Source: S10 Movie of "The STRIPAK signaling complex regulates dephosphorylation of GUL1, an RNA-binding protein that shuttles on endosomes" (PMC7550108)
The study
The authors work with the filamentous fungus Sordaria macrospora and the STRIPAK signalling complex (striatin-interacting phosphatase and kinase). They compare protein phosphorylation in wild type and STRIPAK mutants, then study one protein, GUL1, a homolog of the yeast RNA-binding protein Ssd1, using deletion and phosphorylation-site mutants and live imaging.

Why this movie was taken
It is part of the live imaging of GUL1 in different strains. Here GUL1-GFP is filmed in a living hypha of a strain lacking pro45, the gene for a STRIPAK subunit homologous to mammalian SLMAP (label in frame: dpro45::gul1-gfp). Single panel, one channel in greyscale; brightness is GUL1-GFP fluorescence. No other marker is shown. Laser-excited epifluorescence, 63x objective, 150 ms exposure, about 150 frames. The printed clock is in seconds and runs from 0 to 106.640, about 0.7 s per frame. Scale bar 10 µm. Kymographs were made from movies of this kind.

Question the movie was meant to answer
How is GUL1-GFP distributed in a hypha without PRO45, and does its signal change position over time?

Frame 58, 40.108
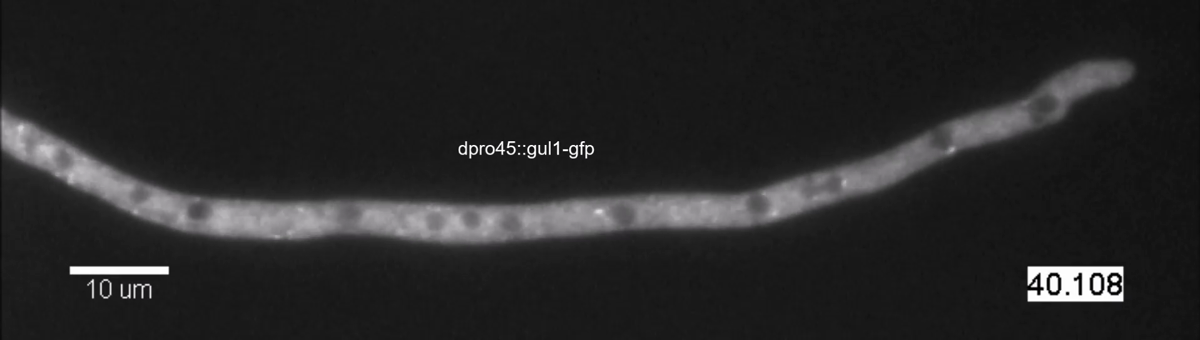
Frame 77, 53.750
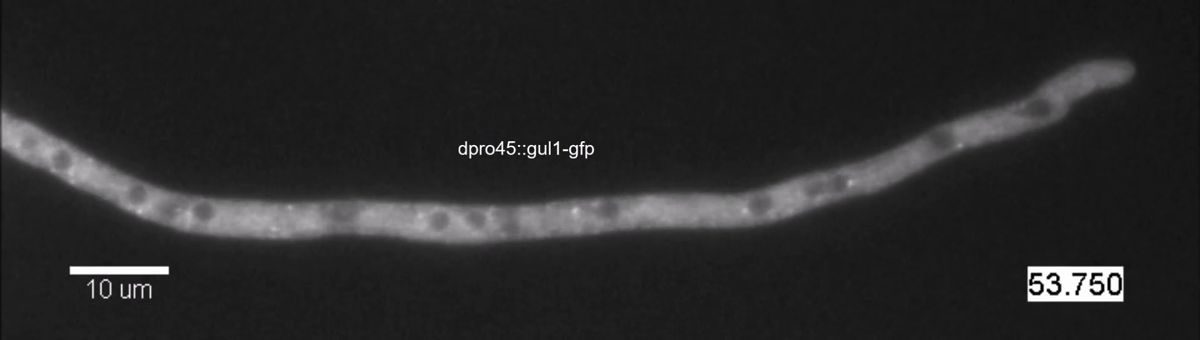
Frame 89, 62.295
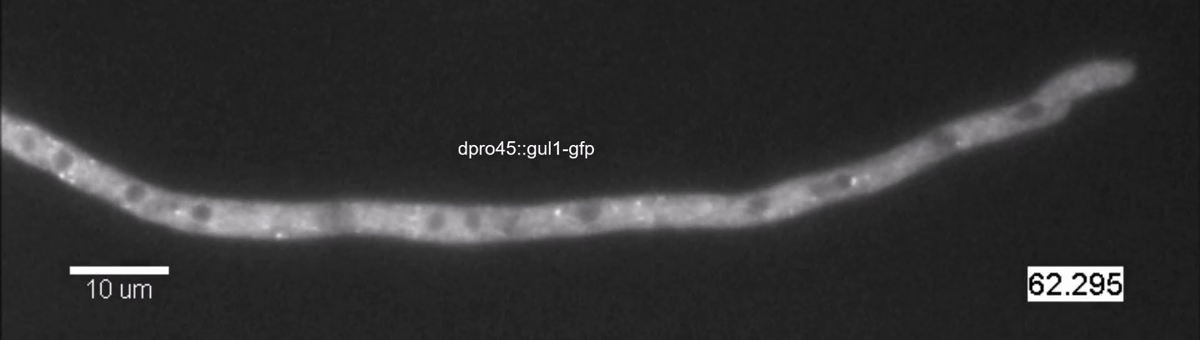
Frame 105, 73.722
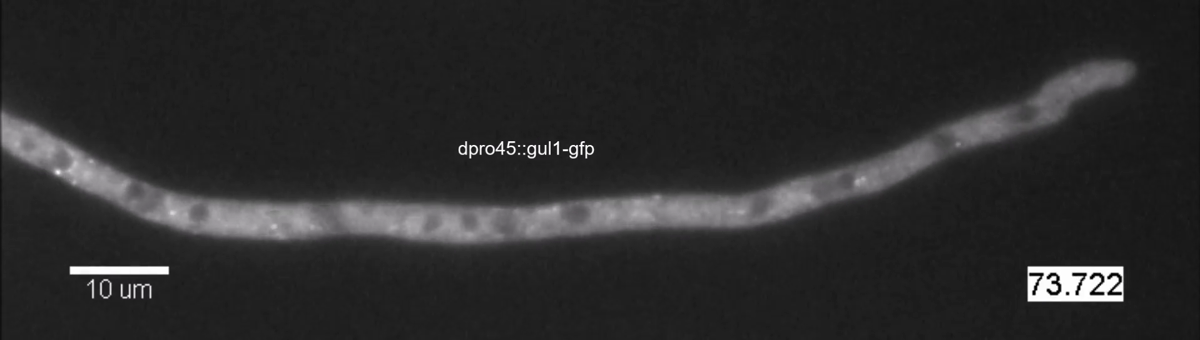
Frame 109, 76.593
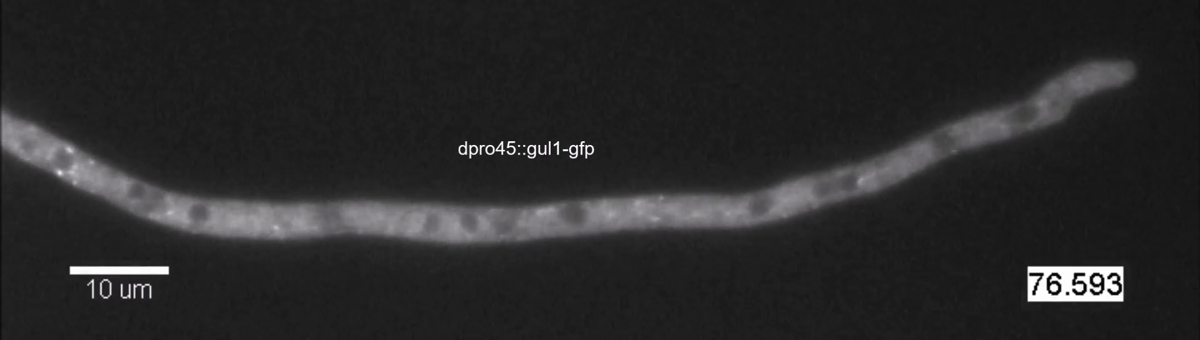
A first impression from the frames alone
An accidental focus drift suggests GUL1 puncta lie in a different layer of the cell from the dark bodies. Seen: puncta are more numerous and more distinct in the frames between roughly 40 and 89 s, when the bodies gradually lose sharpness, and several vanish in one 0.7 s step when the bodies sharpen together at 90.2 s. Inference: many puncta and perhaps their tracks lie nearer the upper or lower cortex, while the bodies fill the mid-plane. The scarcity of runs after 90 s could then be a change of depth and not a change of transport, and puncta scored as beside a body in projection may be above or below it. A rising display gain may contribute to the earlier increase but not to the abrupt loss.

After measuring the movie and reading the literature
Focus slip swaps spots, but motion faded earlier
In one filmed fungal hypha a focus slip corrected at 90 s swapped one set of GUL1 spots for another of similar number, so the spots are not confined to a layer apart from the dark bodies, and fast spot movement had already faded while the picture was still sharp.

This rests on one hypha, one film and one refocus; no z-stack, tubulin marker or second film of this strain was available, so depth is inferred.

GUL1-GFP shows as small bright puncta in a bright cytoplasm with dark rounded bodies, probably mostly nuclei by comparison with H2A-mRFP (inference). The first reader saw the bodies blur and then sharpen together at 90.2 s, and proposed that puncta occupy a different layer, so that missing runs after 90 s might be an effect of depth.

The focus event is real. Edges soften from about frame 48, most after 112, and recover in one frame at 128 with body contrast and cell width. It is the largest change of pattern among 149 steps.

The puncta are exchanged more than lost: 17 of 21 vanish and 15 of 19 afterwards are new, with similar totals at two of three thresholds and a fall from 9.8 to 8.0 at the strictest. Puncta therefore occur in the plane where most bodies are sharp as well as out of it. Bodies also differ in depth: one fades on refocus. Against this reading, centre spots fall and edge spots rise at all three thresholds, as a weak peripheral bias would give. The earlier increase of puncta starts while edges are sharp and returns late when they are sharp again; it follows time and background more than blur, with a weak focus effect left.

Depth does not explain the lost runs well. Fast motion, about 1.1-1.8 um/s, is present only in frames 2-35, strongly in the upper lateral band and weakly in the other two. It is absent in frames 36-52, when focus is still good at first, and does not return after refocus in any band, although artificial fast runs are detected there, if somewhat less strongly. Slower motion goes on unevenly, for example about 0.7 um/s along the lower side in frames 70-86, and in mixed-speed measures to about frame 93. So transport in this hypha lost its fast component and then mostly faded. The cause is untested. GUL1 and Rab5 control films do not slow, but end at 22 s, before the change happened here.

The paper reports even distribution and shuttling near 2.5-2.7 um/s, faster than my earliest peak of about 1.5 um/s. I found no mention of focus or rundown. Neurospora GUL-1 is already described throughout the cell volume with microtubule-dependent movement. What remains is a technical caution about this film: spot positions relative to bodies depend on focus, and early and late frames should not be pooled for speed.

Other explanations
1. First reader's model: puncta in a layer apart from the bodies, run scarcity due to depth. For: centre spots fall and edge spots rise at refocus at 3 of 3 thresholds; early fast runs are strongest in a lateral band. Against: as many spots appear as vanish; fast motion was present in sharp frames 2-35 and gone by 36-52 before the main defocus. Weak peripheral bias of puncta 30%; depth as main cause of run loss 10%.
2. Refocus landed in a different plane from the start and missed the tracks. For: no z calibration; matching to early frames was uninformative; most runs were in one band, so a small tilt or early sub-threshold z shift could remove them. Against: sharpness and width return near their start values; fast motion is lost in all three bands where it was present. 15%.
3. Display scaling or bleaching. For: background rises 14 to 42; background tracks centre counts better than sharpness; late injected weak runs give a somewhat smaller signal. Against: counts use local contrast, noise addition had no effect; injected runs remain visible. Sole cause 10%.
4. Slow or arrested puncta accumulate as transport runs down. For: bright stationary tracks in later kymographs. Confounded with focus and time; 40% as contributor.
5. Effect of losing PRO45: untestable with 1 hypha; no probability given.

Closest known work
Nearest opened: PMC10512220 (passages read): Neurospora GUL-1-GFP distributed within the entire cell volume, aggregates with microtubule-dependent trafficking, some perinuclear under stress (citing Herold 2019, not found by search). Same: spots throughout the cell, microtubule transport. Differs: no comparison of focal planes, no slowing over a film. PMC7550108 (source, opened by passages and figures): same film; even distribution and shuttling; no depth or decay. What is left as new: only the technical facts about this one film (spot exchange at refocus, loss of fast motion after about 25 s). PMC9200671 (opened by passages): review saying fungal processes change under microscope illumination; general background for one candidate cause. PMC4148197 (opened; passages returned were references only). Abstracts only: PMC9249222, PMC4466420 (endosomal mRNA transport in Ustilago), PMC3407799 (oxidative stress inhibits axonal transport).

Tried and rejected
Fixed-threshold blob count: contaminated by hypha edges; replaced. First run counter returned no output. Two run counters failed mid-movie: shuffled frames gave as many runs; only frames 2-18 clearly beat the shuffle in all 3 bands (upper 3.36 vs 1.42, lower 1.64 vs 0.18, centre 0.82 vs 0.05 per frame), and in 128-151 none did (0.44 vs 0.38, 0.17 vs 0.21, 0.17 vs 0.08). Directional energy covers 4-12 px/frame only, and unlike a check mixes moderate with fast speeds: it still gives positive signals in frames 48-70 (upper z 4.4, centre 2.8, lower 3.7) and 71-93 (lower z 3.8), so moderate motion lasted longer than fast motion. Velocity peaks are not monotonic: upper band 11, 9-10, 2, 4, 2 px/frame. Lower band in 70-86 peaks at 5 px/frame, z 9.5 (about 0.7 um/s), so slowing was uneven. Negative z at fast speeds mid-movie comes from slow wandering spots, a limit of the shuffle null. Matching frame 128 to early frames: uninformative for frames 2-41 (0.18-0.30 for both 127 and 128). The 108-109 brightness change is not a focus change (16% lost). Whole-frame jump test failed its positive control.

